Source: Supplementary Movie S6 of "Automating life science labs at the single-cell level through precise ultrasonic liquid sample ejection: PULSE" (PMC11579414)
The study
The authors build a device that uses focused sound waves to eject droplets holding single cells or reagents onto an open surface, so that each cell can be incubated and imaged in its own nanodrop.

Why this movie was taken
It is a test of following single cells through a stimulus. Single MCF7 human breast cancer cells were printed into a nanodrop array, kept under water-immiscible fluorinert oil in a humidified chamber, and raised to 43 °C at 9 h. Blue is the apoptosis marker Annexin V CF350, which reports the membrane reversal of apoptotic cells. The movie is a montage of small square tiles, in six rows of ten with the top left left blank for the clock; each tile is taken to be one nanodrop position, though the file does not say so. The clock runs from 0 to 22 h over 23 frames, about 1 h apart. No scale bar is visible in the frames supplied.

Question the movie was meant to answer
Does the apoptosis marker signal of individual cells change over the recording, when, and how alike are the cells?

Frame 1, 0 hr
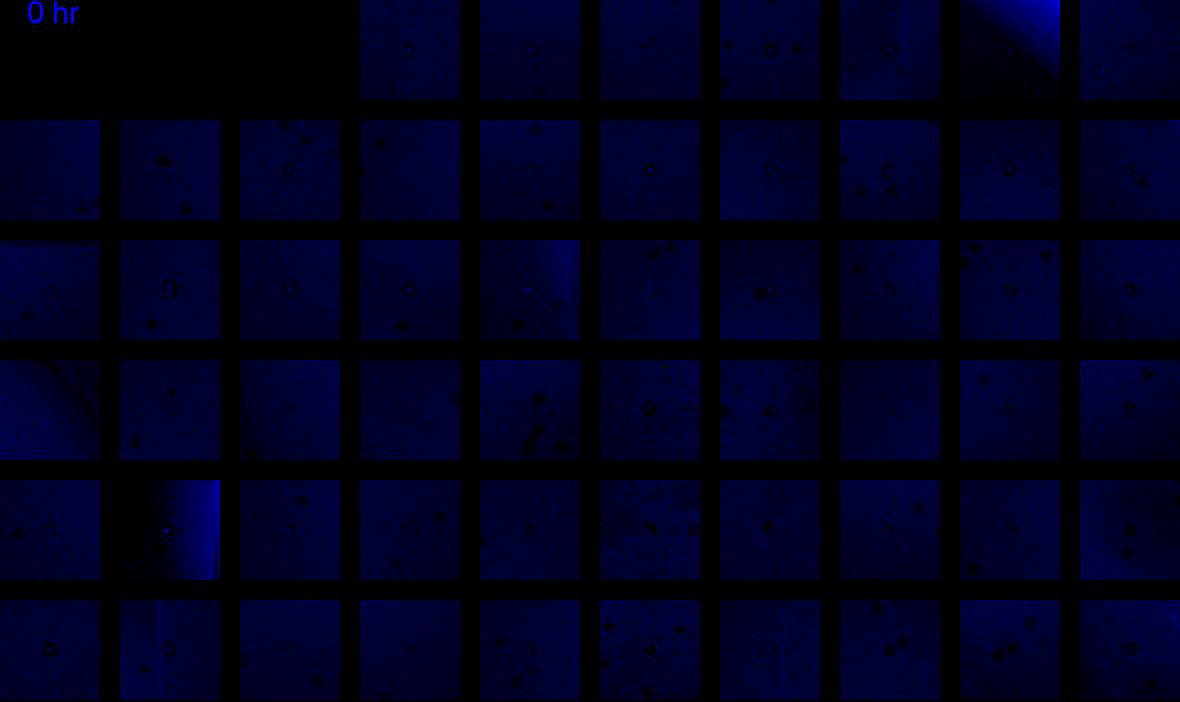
Each tile should hold one MCF7 breast cancer cell, isolated in a nanodrop under oil, so its fate depends on its own state and a tiny private volume of medium rather than on neighbours. In a healthy cell, ATP-driven flippases keep phosphatidylserine on the inner leaflet of the plasma membrane. During apoptosis, caspases inactivate flippases and activate scramblases, and the exposed lipid binds Annexin V in a calcium-dependent way. MCF7 cells lack functional caspase-3, so work elsewhere points to other effectors such as caspase-7. The step to 43 °C at 9 h will test when protein-damaging heat overwhelms each cell's heat-shock defences. Annexin V also enters ruptured cells, so signal alone cannot separate apoptosis from necrosis.

At 0 h nearly all the cells appear to keep their lipid asymmetry: near most tile centres there is only a small dark spot or faint ring against a dim, fairly even haze. The haze is probably unbound Annexin V, with the cell body excluding it, though some dark spots away from the centre may be debris. A few cells carry a faint bright speck, possibly early exposure or printing damage. The bright wedges in two tiles lie away from the cell and are not evidence of apoptosis.

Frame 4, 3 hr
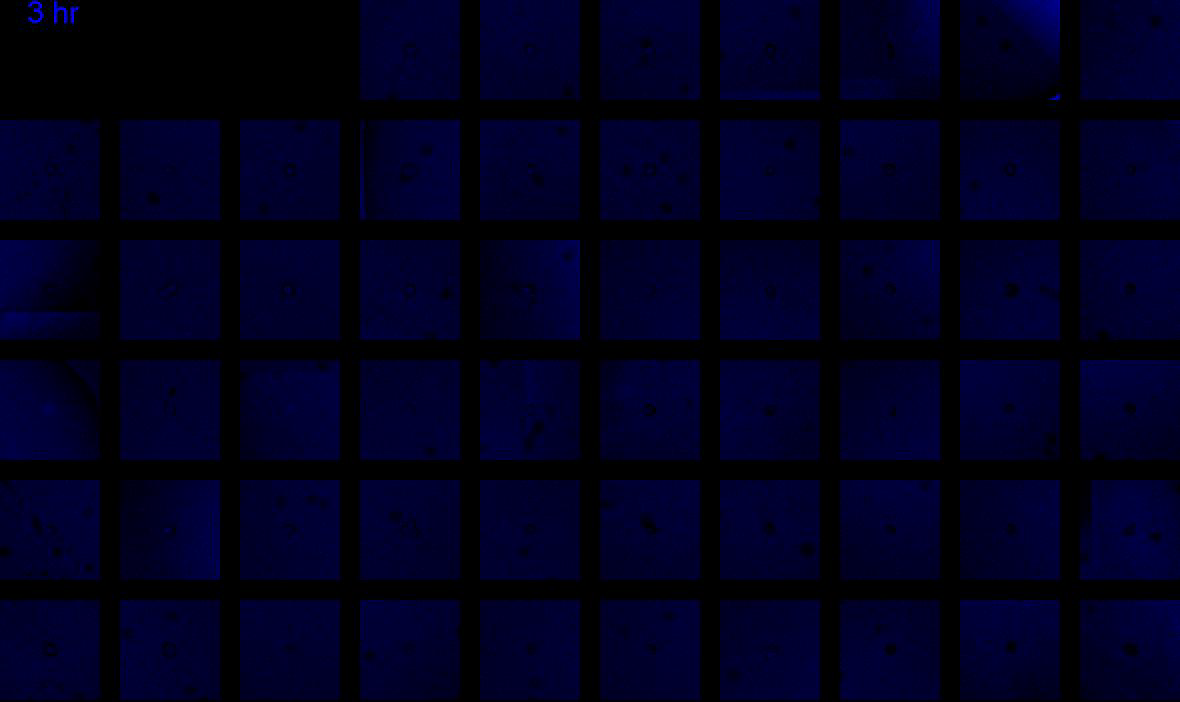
Nearly all the cells hold their phosphatidylserine inside through these first three hours, still well before the heat step. Most cell positions remain a dark spot or thin ring in the dim haze, and no cell develops a strong Annexin V signal. Printing, isolation and the oil cover have therefore not set off a wave of membrane reversal, which makes this stretch a useful baseline, though a quiet marker does not prove that the cells are healthy.

The few bright specks at 0 h do not build up. The one in the second tile of the fifth row dims along with its surroundings, another in the third row fades, and one in the first tile of the second row appears only at 1 and 2 h. That weakens my suggestion of early exposure, since Annexin V on a dying cell would usually persist or grow. The exception is the first cell of the fourth row, whose diffuse glow lasts from 1 h onward and stands clearly above the haze, so it may already be binding some marker. The off-centre dark spots jump from hour to hour, often together, while the cell stays centred; in the study's recording of unheated nanodrops similar marks stay fixed to the camera, so most are probably on the optics rather than attached cells.

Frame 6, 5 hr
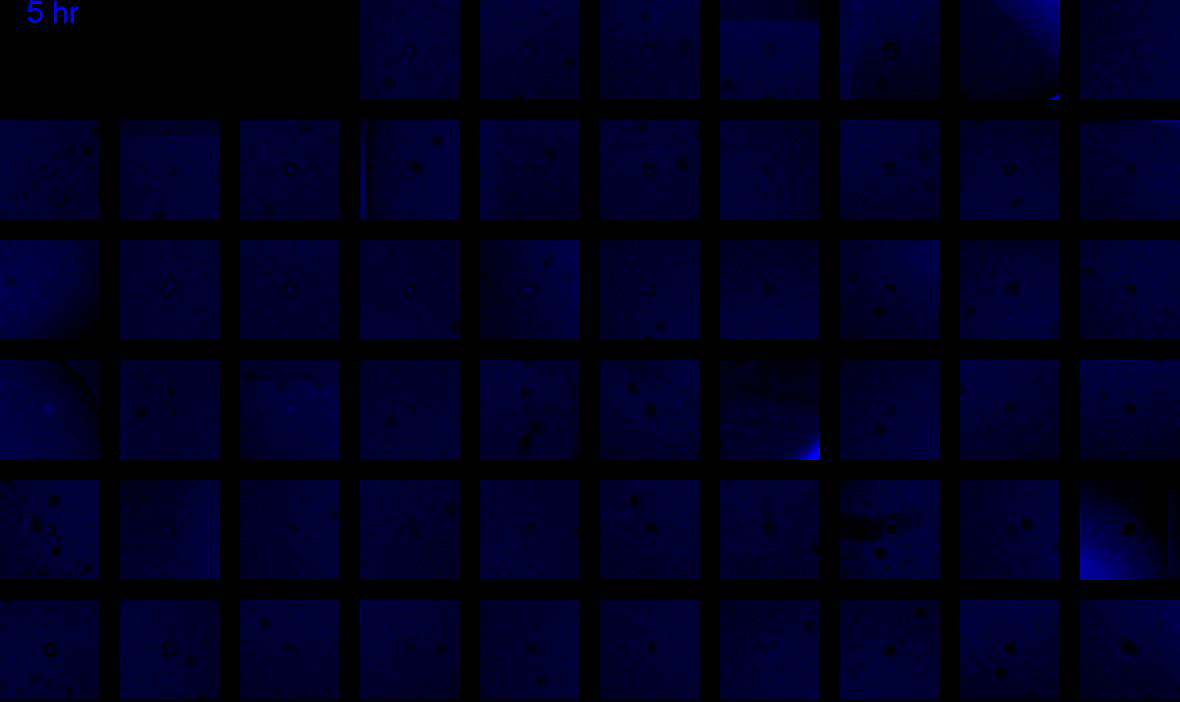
Nearly all the cells still keep phosphatidylserine on the inner leaflet at 5 h, four hours before the heat step, as their positions stay dark or thinly ringed with no Annexin V build-up. The main exception is the first cell in the fourth row: its glow has lasted and slowly strengthened into a compact spot while the haze around it has hardly changed. Slow growth at the cell position fits gradual lipid exposure better than the fleeting specks did, so I call it a candidate early death, probably from printing or handling damage. The third cell of the same row has turned from slightly dark to faintly bright since about 3 h, a much weaker second candidate.

The new bright wedges, in the seventh tile of the fourth row and the last of the fifth, lie away from the cells and probably come from the drop edge or uneven illumination. The last cell of the fifth row stays dark beside its wedge, so nothing suggests membrane reversal there. In the last tile of the fourth row, a second dark spot beside the cell at 4 h is gone by 5 h, which suits a passing optical mark or debris rather than division.

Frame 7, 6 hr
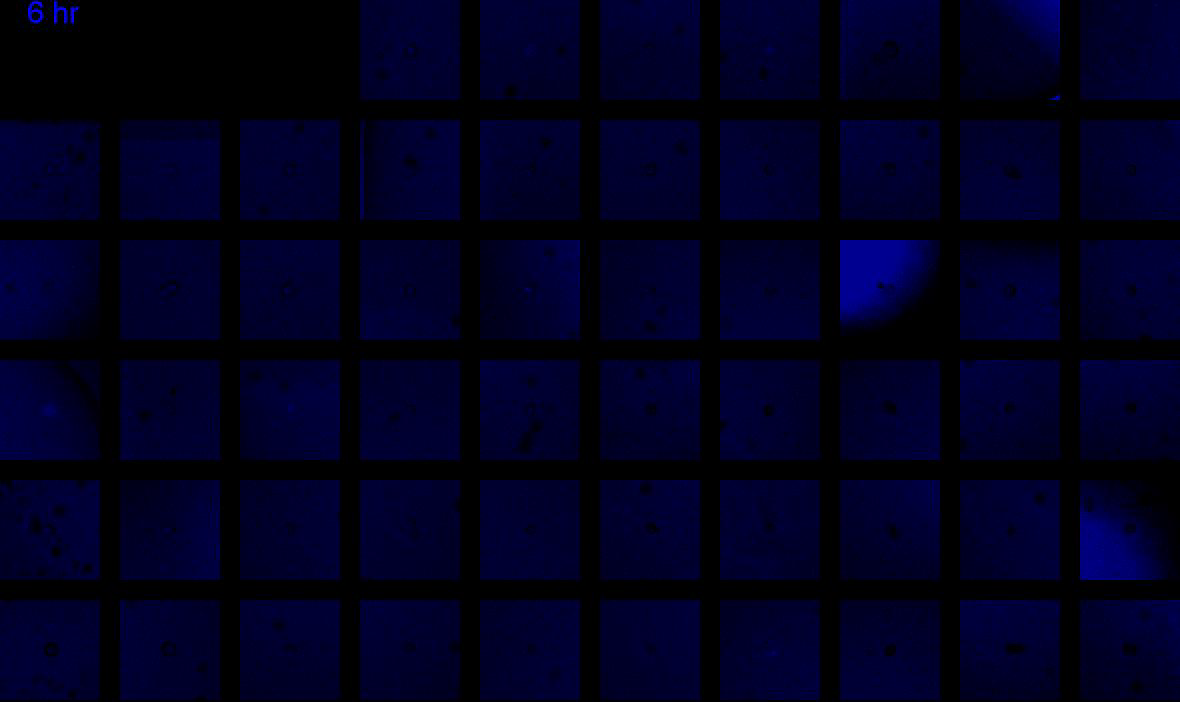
Most cells still keep phosphatidylserine on the inner leaflet at 6 h, three hours before the heat step, but a few begin to change. The fifth and seventh cells of the first row switch from a dark ring to a faint, diffuse glow, and the seventh cell of the last row also turns faintly bright. A cell that first excludes the marker and then glows at the same place could be starting to bind Annexin V, though these signals need to persist before they suggest membrane reversal.

The eighth tile of the third row brightens most, but the glow fills a broad, curved-edged area and its central dark spots stay dark inside it. A dying cell would bind Annexin V at its own surface, so this is probably the drop's edge or uneven light reaching the cell's position. The wedge in the seventh tile of the fourth row has gone, supporting a non-cellular source, and the last cell of the fifth row stays dark beside its larger glow.

The first cell of the fourth row keeps its compact spot and is still slowly strengthening, so it remains a candidate for slow or partial lipid exposure.

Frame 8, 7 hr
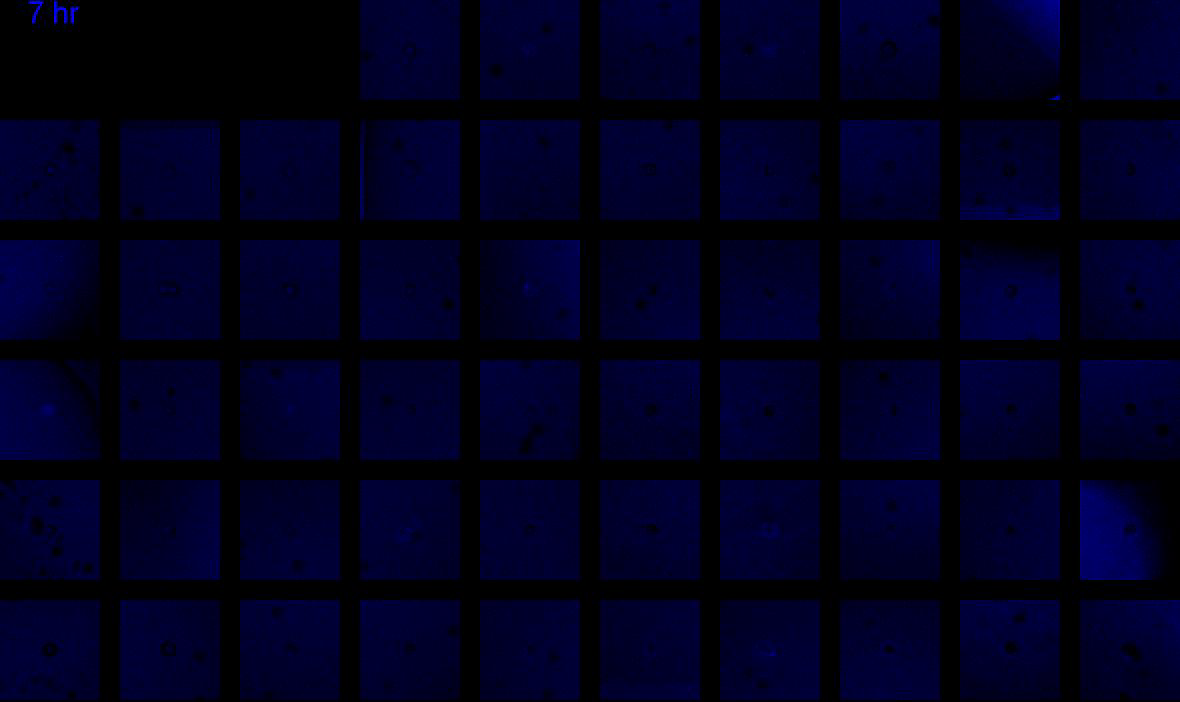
A small group of cells probably begins exposing phosphatidylserine by 7 h, two hours before the heat step, while most of the rest stay dark or ringed. The fourth and seventh cells of the fifth row change within the hour from dark to grainy or ring-like glows, and the fifth cell of the third row brightens. A glow tracing the edge of the seventh cell suits Annexin V on its surface. The seventh cell of the last row strengthens, and the fifth and seventh of the first row keep the faint signal gained at 6 h. Eight of the 57 cells now stand out, at least weakly, above their haze. Heat cannot have started these, so printing damage or confinement in a nanodrop is more likely.

The glow over the eighth cell of the third row has vanished and left no bright rim or spot, which supports a drop-edge or lighting source. The last cell of the fifth row now sits inside its glow yet stays dark, as expected if its membrane is not binding the marker.

The first cell of the fourth row keeps its compact spot with only a slow gain, which suits limited exposure better than a rapidly progressing death. Second dark spots beside some cells, as in the last tile of the third row, are probably optical marks or debris, not evidence of division.

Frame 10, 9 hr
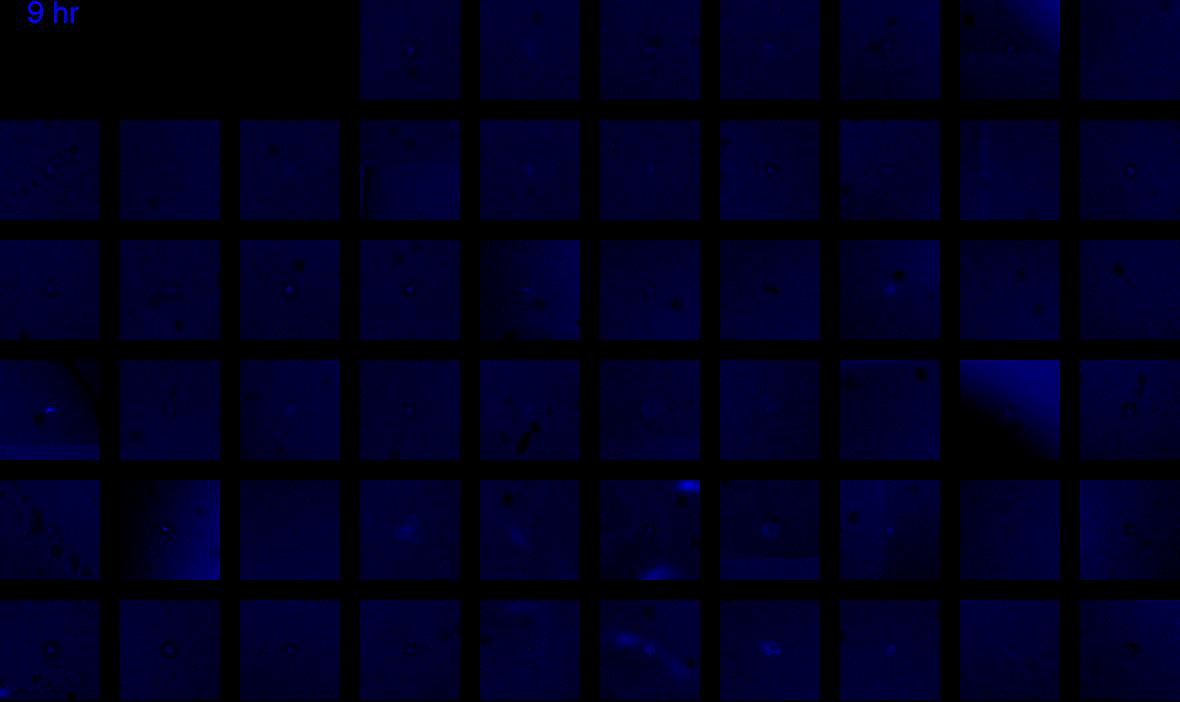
About a fifth of the cells have probably begun exposing phosphatidylserine by 8 h, just before the heat step, while most still bind little Annexin V. The fourth and seventh cells of the fifth row strengthen, the fourth becoming a broad, uneven patch, and the seventh cell of the last row, the sixth beside it and the eighth of the third row brighten at 8 h and again at 9 h. Because these rises start before the heating, heat cannot have started them; printing stress or confinement in a nanodrop is more likely.

At 9 h most cells change together: their dark centres fade or become pinpoints, while new wedges and streaks arise away from cells, including the arc in the sixth tile of the last row. Such simultaneity suggests warming or handling moved the drops or the focus, although a shape change of the cells themselves could add to it. The first cell of the fourth row sharpens abruptly in this same hour, so its jump may be partly optical and does not yet show faster exposure. Heat-induced apoptosis usually takes hours, so new faint specks at 9 h must persist to count as membrane reversal.

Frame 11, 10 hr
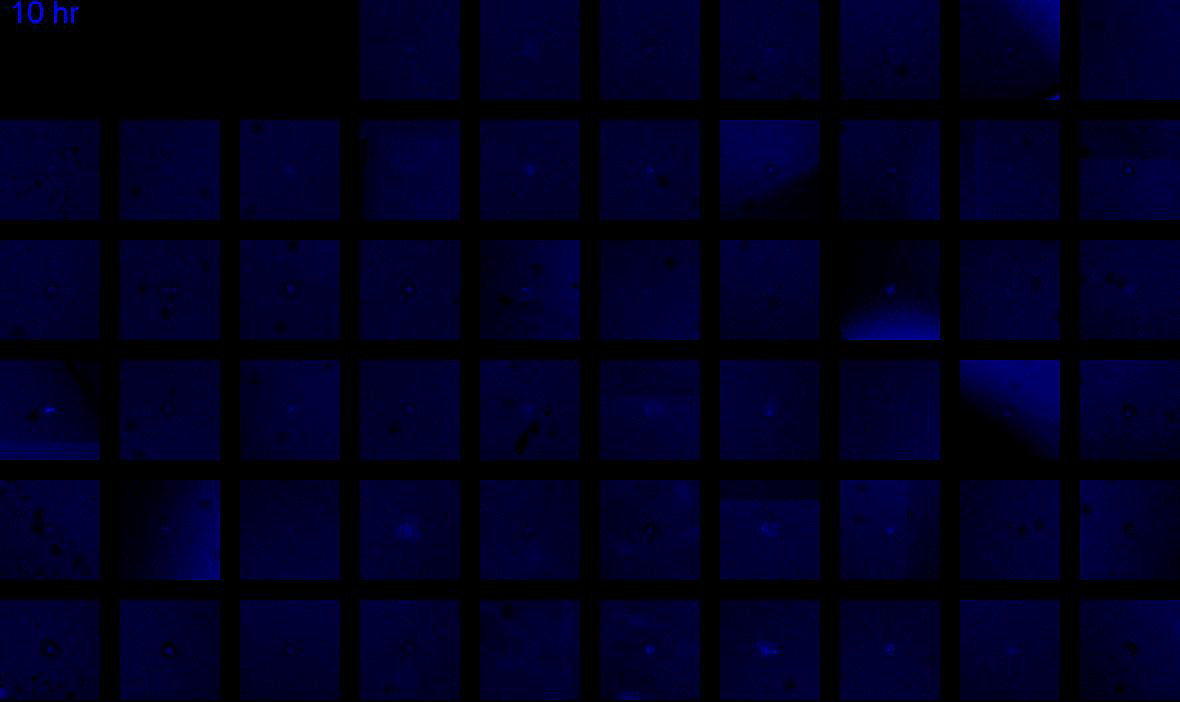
The early group of cells now keeps and mostly strengthens its Annexin V signal, while most cells still bind little after about an hour of heating. The first cell of the fourth row and the seventh of the last row stay bright, and the fourth cell of the fifth row is now one of the strongest, as expected of lasting phosphatidylserine exposure. The eighth cell of the third row remains a compact spot even where its surroundings darken, so the nearby wedge does not explain its signal. In the last row, the sixth cell keeps its central spot after the arc vanishes, making it a stronger candidate, and the eighth keeps a growing spot.

The seventh cell of the fourth row turns from nearly unlabelled to a clear central signal within the hour, and the fifth and sixth of the second row gain too, but the speck in the second tile of the fifth row fades, so one hour's gain is weak evidence. Heat at 43 °C is known to unfold proteins and induce protective chaperones such as HSP70; most cells are probably still in that lag before any commitment to death.

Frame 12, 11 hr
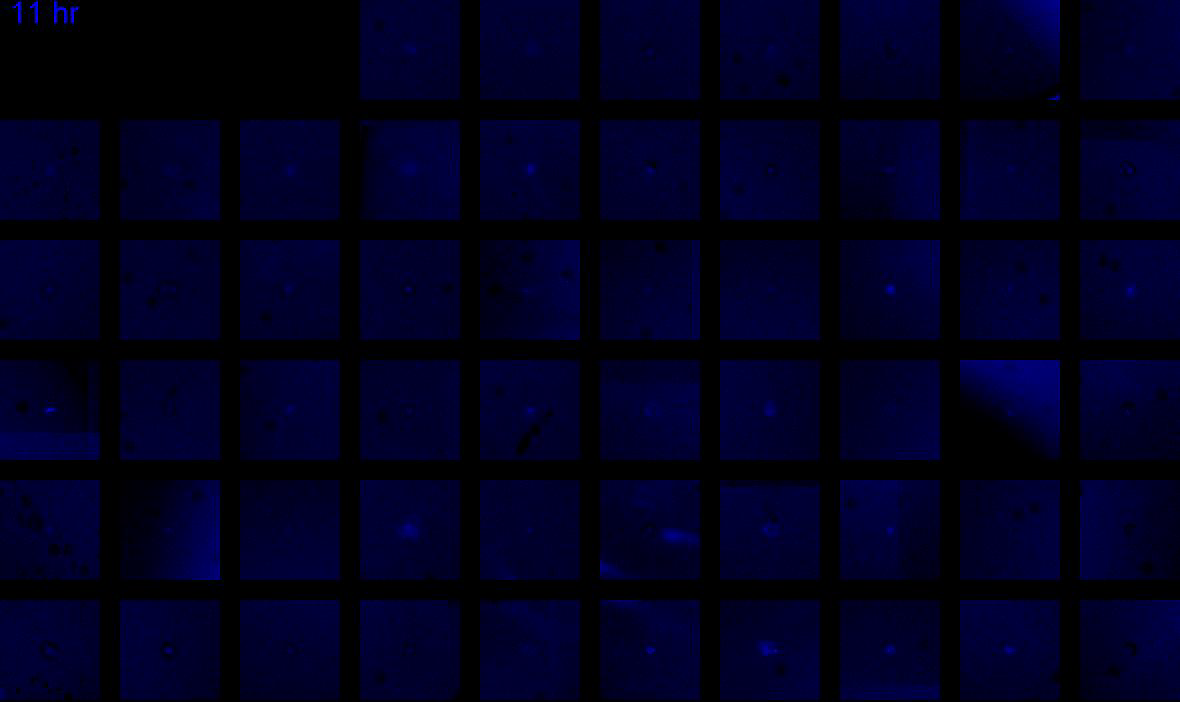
More cells are probably beginning to expose phosphatidylserine about two hours into heating, each on its own schedule; about a third now stand clearly above the haze. The eighth cell of the third row has brightened into a sharper spot while the wedge beside it has gone, which further ties its signal to Annexin V on the cell. The last cell of the third row and the ninth of the last row, faint at 10 h, now stand out as compact spots, and the fifth cell of the fourth row strengthens beside its fixed dark debris.

The seventh cell of the fourth row has strengthened, and the fifth of the second row gains further while the sixth only holds. The fourth cell of the fifth row and the eighth of the last row also keep gaining. The first cell of the fourth row and the sixth and seventh of the last row hold their signal. Many others remain dark or ringed, so uneven heat-shock defences or prior damage may set the timing, though without unheated cells heat cannot be separated from continuing nanodrop stress. The streak in the sixth tile of the fifth row lies away from the cell and is not evidence of death.

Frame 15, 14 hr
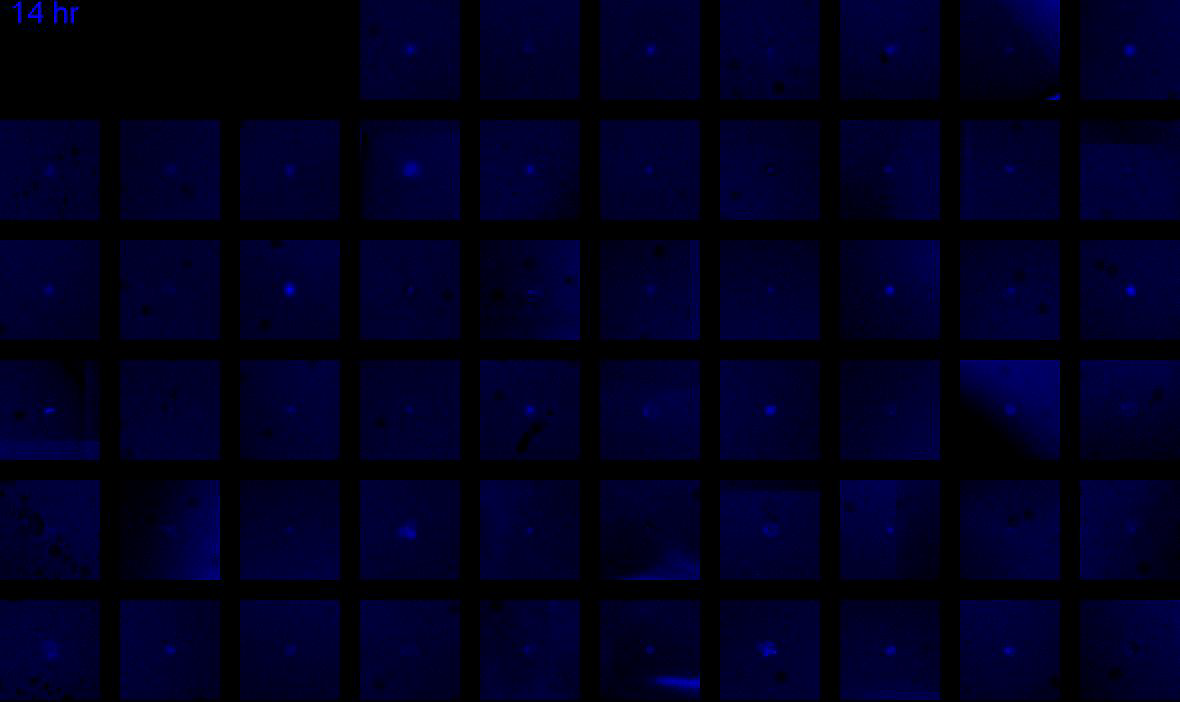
Membrane reversal probably spreads through most of the cells three to five hours into heating: about three-quarters now stand clearly above the haze, against about a third at 11 h. The delay fits damage outlasting the chaperone response and then engaging mitochondria and caspases; in mouse fibroblasts and Jurkat cells, heat-shock death depends strongly on the mitochondrial activator BIM (PMC3888412). The third cell of the third row gains most of its signal in the single hour to 12 h. The last of the first row climbs in steps from 11 to 14 h, and the fourth of the second row builds as steadily into a broad spot. Exposure is therefore abrupt in a few cells but takes several hours in many, on top of onsets that are themselves spread over hours.

The last cell of the third row and the ninth of the last row keep their signal, and the seventh of the fourth row strengthens. The second cell of the last row changes from a dark ring to a compact spot by 14 h, consistent with Annexin V binding. The sixth of the second row has not gained, so I overrated it.

Some cells, such as the second of the fourth row, remain nearly unlabelled. The synchrony is therefore loose, and heat remains a probable cause without unheated cells.

